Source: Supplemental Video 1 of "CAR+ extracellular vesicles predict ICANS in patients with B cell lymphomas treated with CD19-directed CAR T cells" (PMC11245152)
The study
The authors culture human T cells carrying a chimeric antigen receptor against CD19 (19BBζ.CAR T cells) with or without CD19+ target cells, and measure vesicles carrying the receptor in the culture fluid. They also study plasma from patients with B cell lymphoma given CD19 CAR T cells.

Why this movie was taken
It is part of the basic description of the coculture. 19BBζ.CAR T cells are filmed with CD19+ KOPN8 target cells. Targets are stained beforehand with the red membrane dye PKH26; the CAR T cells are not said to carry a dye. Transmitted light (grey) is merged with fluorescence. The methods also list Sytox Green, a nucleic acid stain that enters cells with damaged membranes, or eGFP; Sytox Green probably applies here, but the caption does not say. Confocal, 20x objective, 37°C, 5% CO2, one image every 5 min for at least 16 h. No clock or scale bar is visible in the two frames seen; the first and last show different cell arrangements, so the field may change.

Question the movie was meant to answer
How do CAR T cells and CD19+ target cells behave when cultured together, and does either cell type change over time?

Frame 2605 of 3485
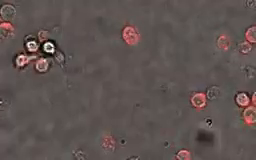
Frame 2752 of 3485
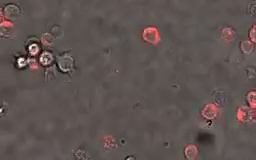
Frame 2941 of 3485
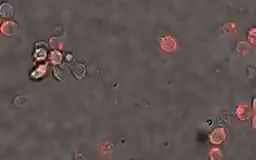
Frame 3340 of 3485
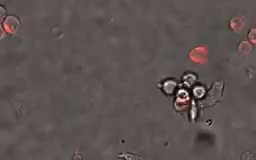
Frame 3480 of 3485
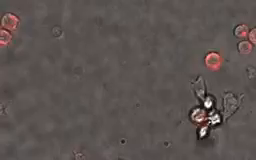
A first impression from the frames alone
A long-anchored CAR T-target cluster suddenly detaches and travels behind a spread, tethered T cell. Seen: the cluster stays in one place from about frame 442 to 2883. A thin, spread unlabelled cell then extends ahead, and the group crosses much of the field by frame 3281. The nearest isolated target moves only about a quarter as far, and fixed specks stay still. Inference: an adherent T cell may tow its partners through CAR-CD19 and integrin bonds, which would turn a static killing site into a mobile one. The direction is also that of the general drift, so release of an anchor followed by flow is the main alternative. A tall cluster could feel faster flow than a single cell near the floor. The KOPN8 triplet did not outrun single targets, which argues weakly against a simple aggregate-size effect, but it was probably partly stuck.

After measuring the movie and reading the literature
A crawling T cell may tow a cluster
In one event in one film, a clump of T cells and leukaemia cells that had stayed put comes loose and crosses the field behind a crawling unlabelled cell. It once turns against the drift of a nearby lone cell, which points to crawling rather than liquid flow alone but does not prove towing.

Limits first. This is one departure of one cluster. The needed controls, target-only aggregates, beads or a cut link, are not in the files, and a flow test added on checking came out partly against towing.

A clump of T cells and leukaemia targets sits at the left for most of the film. From about frame 2923 it travels about 144 px in 40 images, against 35 px for the nearest lone target, while a fixed speck stays put. If a target is about 12 µm wide, an assumption, the speed is near 0.4 µm/min.

Three things favour crawling. The spread cell ahead moves off first: its gap to the core rises from about 27 to 44 px, then closes. Between 3043 and 3091 it turns up the image and the core follows by 12 px while the lone target moves down by 6 px. In four-image windows leader and core share vertical direction in 9 of 9, the lone target and core in 5 of 9.

Three things speak against a simple towing story. The lone target's steps also correlate with the core, at 0.31 against 0.50 for the leader, so some motion is shared across the field. In five-image windows the target agrees in 6 of 6 and the leader in 4 of 6. Whether the leader precedes the core in time is significant in one of two tests.

Video 2 shows the same kind of coculture. There 19 of 21 tracked aggregates and 6 of 99 lone targets move over 20 px, and aggregates present together move in unrelated directions. The ratio is inflated by different linking limits, but the directions argue against one uniform stream. Mobile clusters are therefore ordinary in this system. The one moving aggregate viewed closely has no single front cell, which favours shared crawling.

At departure a pale round body stays behind while the neighbouring red cell stretches and goes with the group. This suggests mechanical connection within the cluster. A line from leader to core shows in some images only. What released the cluster is unknown, and the leader had been active for many images before.

The bond is untested. Clusters form with CD19-negative K562 cells too, and the product contains T cells without the receptor, so the leader may not be a CAR T cell.

The paper does not report the movement in the figures and passages examined. Activated NK cells dragging targets is already in print as an unshown remark. What remains new is one tracked case of a multi-cell group going from still to mobile.

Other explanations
1. Anchor release plus flow or drift, about 20%. For: net direction matches the drift; the downward part is no larger than the drift of earlier singles; the target's steps correlate with the core; a taller cluster may feel faster flow. Against: one clear opposite turn at 3043-3091; unrelated aggregate directions in Video 2. Local convection is not excluded.
2. Shared crawling by several attached cells, or pushing from behind, about 30%, counted within active movement. For: elongated rear and lower cells; no single front cell in the Video 2 aggregate examined. Against: leader-core agreement in 9 of 9 four-image windows.
3. Separate movement of leader and cluster to the same cue, about 10%. For: no visible link about 2983-3049. Against: line at 3139 and 3163.
4. Stage shift, splice or tracking error, under 2%: speck and pale body stay put; hand and automatic core tracks agree, r 0.98-0.999.

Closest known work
Nearest: PMC3945532 (opened for passages). Activated human NK cells were occasionally seen dragging targets along after conjugation (data not shown there), and some moved at considerable speed while conjugated. Same: a killer lymphocyte pulls an attached target. New here at most: several cells carried together, the change from still to mobile, a CAR T coculture, and tracks of leader and group, all from one event.
PMC7669268 (opened for passages): T cells and CAR T cells swarm to targets by CCL3/CCL4. Differs: recruitment of cells, not travel of the formed cluster.
PMC5775504 (opening only): durable T cell contacts in moving 'kinapse' mode on antigen surfaces.
PMC11721525 (opening only): 4-1BB CD19 CAR T cells form lengthy synapses and kill cooperatively; the opening does not mention group movement.
From memory and not found: B cells leading attached helper T cells, a lead only.

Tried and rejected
Stage drift: rejected. Flow as sole cause: weakened, not excluded; the added lone-target test came out partly against towing. Hand bias: automatic leader detection agreed (median error 3.1 and 2.3 px) and gave lags -1/0/+1 of 0.08/0.45/0.35, though its window is centred on the core, which can inflate lag 0. Strict lead in time: not claimed. Median cosine 0.88 between leader bearing and core step: not used, as both share the rightward trend. A track of merged red objects (area 881 px) around the KOPN8 triplet moves only 0.29 px per image on each axis from 739 to 3151; it offers no support for large target groups drifting faster, but its identity is mixed and it may be stuck. Video 2 caveat: singles were linked with a 6 px limit, aggregates with 25 px. All 21 aggregates have at least one step over 6 px, and some of that is outline change, so the aggregate-to-single ratio is an upper estimate.

